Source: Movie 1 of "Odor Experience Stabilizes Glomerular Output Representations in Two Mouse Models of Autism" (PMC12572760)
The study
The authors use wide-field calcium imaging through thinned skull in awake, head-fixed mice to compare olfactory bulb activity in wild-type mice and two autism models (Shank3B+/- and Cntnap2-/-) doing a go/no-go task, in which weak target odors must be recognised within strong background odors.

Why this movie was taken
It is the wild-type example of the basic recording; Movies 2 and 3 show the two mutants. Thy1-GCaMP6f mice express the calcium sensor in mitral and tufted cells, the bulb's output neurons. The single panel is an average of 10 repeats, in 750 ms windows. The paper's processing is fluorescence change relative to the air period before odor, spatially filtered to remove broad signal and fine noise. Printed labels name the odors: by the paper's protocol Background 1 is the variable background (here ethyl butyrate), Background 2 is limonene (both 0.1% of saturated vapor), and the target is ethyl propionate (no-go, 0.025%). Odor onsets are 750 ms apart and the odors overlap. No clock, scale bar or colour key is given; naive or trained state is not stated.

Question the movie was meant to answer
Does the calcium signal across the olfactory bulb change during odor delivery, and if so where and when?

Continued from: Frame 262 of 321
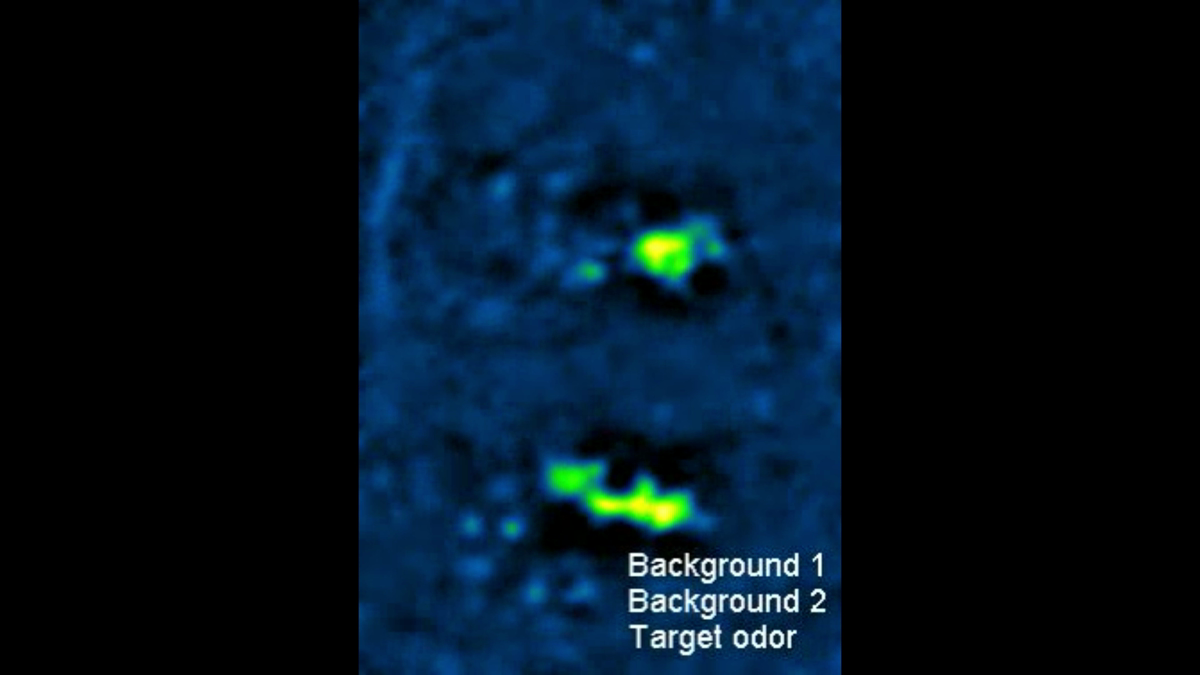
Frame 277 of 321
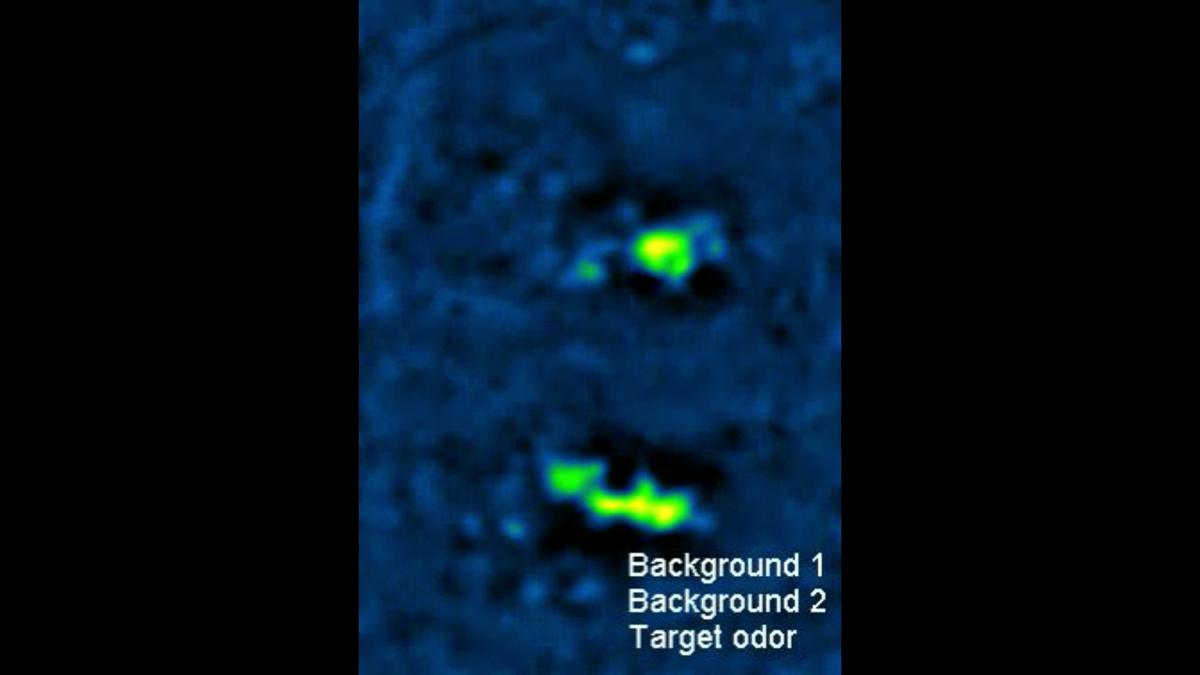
The output cells go through another shared swing, rising and then losing calcium together while all three odors stay labelled. GCaMP6f signal in the weak glomeruli of both bulbs stays up until about frame 267 and falls by 271–273. The main clusters rise modestly to frames 267–271 and then drop. The smaller group peaks at about 269–273 in both bulbs and falls last. By frame 277 most strong sites are back near or slightly below their frame 262 level. The far flank of one main cluster fades more steadily. A gap between inhalations or shallower sniffing fits this sequence, in which strongly driven cells lag weak ones; adaptation or inhibition could add to the flank's loss.

The weak glomeruli show no clear rebound near frame 274, where the 0.3 s rhythm predicted one. That estimate therefore looks too regular: breathing may have slowed, or sniffs may have drifted out of alignment across repeats.

The dark zone beside one main cluster shrinks as the cluster dims and leaves two separate pits by frame 275. The second pit thus stands out because its surroundings recover. It is no evidence of fresh inhibition.

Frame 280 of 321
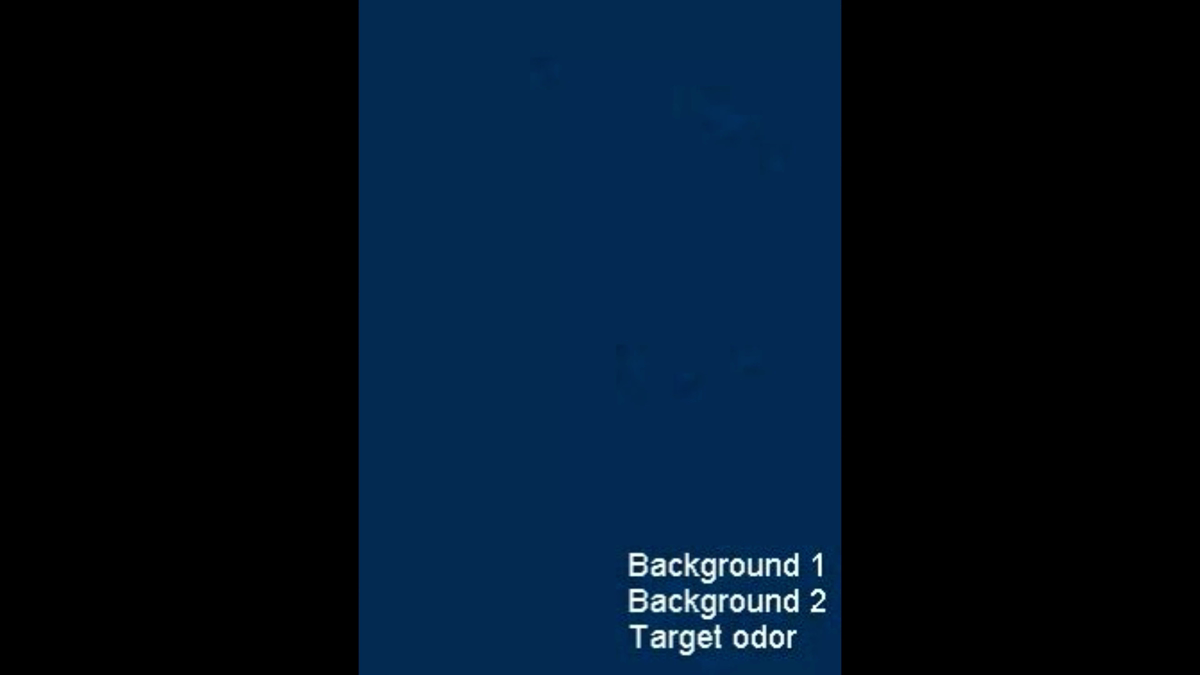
The recorded response ends at frame 280, which is a blank or reset frame and not silencing of the bulb. Frames 277 to 279 repeat one image, so they show the last recorded state of the output cells but cannot show that it was stable.

Mitral and tufted cells could not lose their calcium this way. If the 32 frames between labels represent 750 ms, one frame is about 23 ms and each image is held for about 50 ms. In hippocampal dendrites, GCaMP6f signal takes a few hundred milliseconds to halve after a short burst of spikes (PMC5138832). Inhibition or odor removal should leave a fading trace, lasting longest in the strongest glomeruli. Instead the clusters, the dark zones, the edge band and even the background mottling vanish together, although vessels and tissue would not follow neural activity, and all three odors are still labelled.

The last interpretable state is therefore an active map in both bulbs, just after a shared downswing. Recovery after odor offset has not been shown, and whether the weak glomeruli would have rebounded is unresolved.

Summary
Mitral and tufted cells carry each glomerulus's receptor input to cortex, while local interneurons restrain them. The labels appear at frames 85, 117 and 149; if these are 750 ms apart, a frame is about 23 ms and each image lasts about 50 ms. Before odor, the outputs stay near baseline, except that a shared set of glomerulus-sized spots dips at frames 20–24 and brightens at 40–45. After ethyl butyrate's label (85), GCaMP6f signal rises from frame 100, about 0.35 s later, in roughly mirror-image sets of glomeruli, probably in the left and right bulbs. A main cluster leads in each bulb, a smaller group follows, and weak glomeruli wax and wane. After limonene (117) no comparably strong new group appears, though both smaller groups brighten to about frame 140. After the target label (149) the map shifts: from about frame 166, one part of each main cluster strengthens, peaking near 187–196, while the core ethyl butyrate drove hardest only returns toward its earlier level. The map then declines slowly, in swings shared by both bulbs, to frame 279, probably through adaptation and inhibition. From frame 280 the movie is blank, so recovery after odor is not shown.

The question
Yes, output-cell calcium changes during odor delivery, and this movie shows clearly where and when for the first odor: a strong, localised response in both bulbs from frame 100 that persists to 279, while most of the field stays near baseline. It partly resolves the target. The gain beginning about 0.4 s after that label is selective and matched between the bulbs, which fits ethyl propionate driving a subset of glomeruli within the ethyl butyrate map. There is no backgrounds-only or target-alone control, however, so late limonene input or slow changes in the background response remain possible. Limonene's own contribution is ambiguous. The rise at 100–115 takes about 0.3 s, too fast for a 750 ms running average. This is one averaged example without a colour key, so amplitude and animal-to-animal variability remain unknown. It cannot show whether the mouse recognises the target or how the mutants differ as groups.

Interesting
1. Weak glomeruli in both bulbs brighten and dim together (from frame 125 to the end), and most strong sites follow about 50 ms later with proportionally smaller swings. The pre-odor dip and rise involve much the same weak spots. Inhalation probably paces the whole map, with or without odor; in awake mice, sniffing predicts such fluctuations in output cells (PMC3610170). Moderate confidence, because the rhythm is irregular and breathing-related movement is not excluded. Record sniffing and align single trials to inhalation.

2. The target-era shift is mirrored. From about frame 166 the strengthening parts in the two bulbs follow nearly the same time course, different from that of their neighbours. This argues against unequal nostril airflow and for receptor-specific recruitment. Moderate confidence in the shift, low to moderate in its cause. Present each odor alone, omit the target, and vary the target's onset.

3. Dark zones around the clusters grow and shrink with them (for example frames 123–136 and 194–258), and the darkest pits sit at the display floor. A filter surround explains this simply; lateral inhibition scaled to activity and blood absorption remain possible, since a vessel-like streak darkens after frame 165. Low confidence in inhibition. Inspect unfiltered data, correct for blood absorption with a calcium-insensitive wavelength, and silence granule or periglomerular cells.

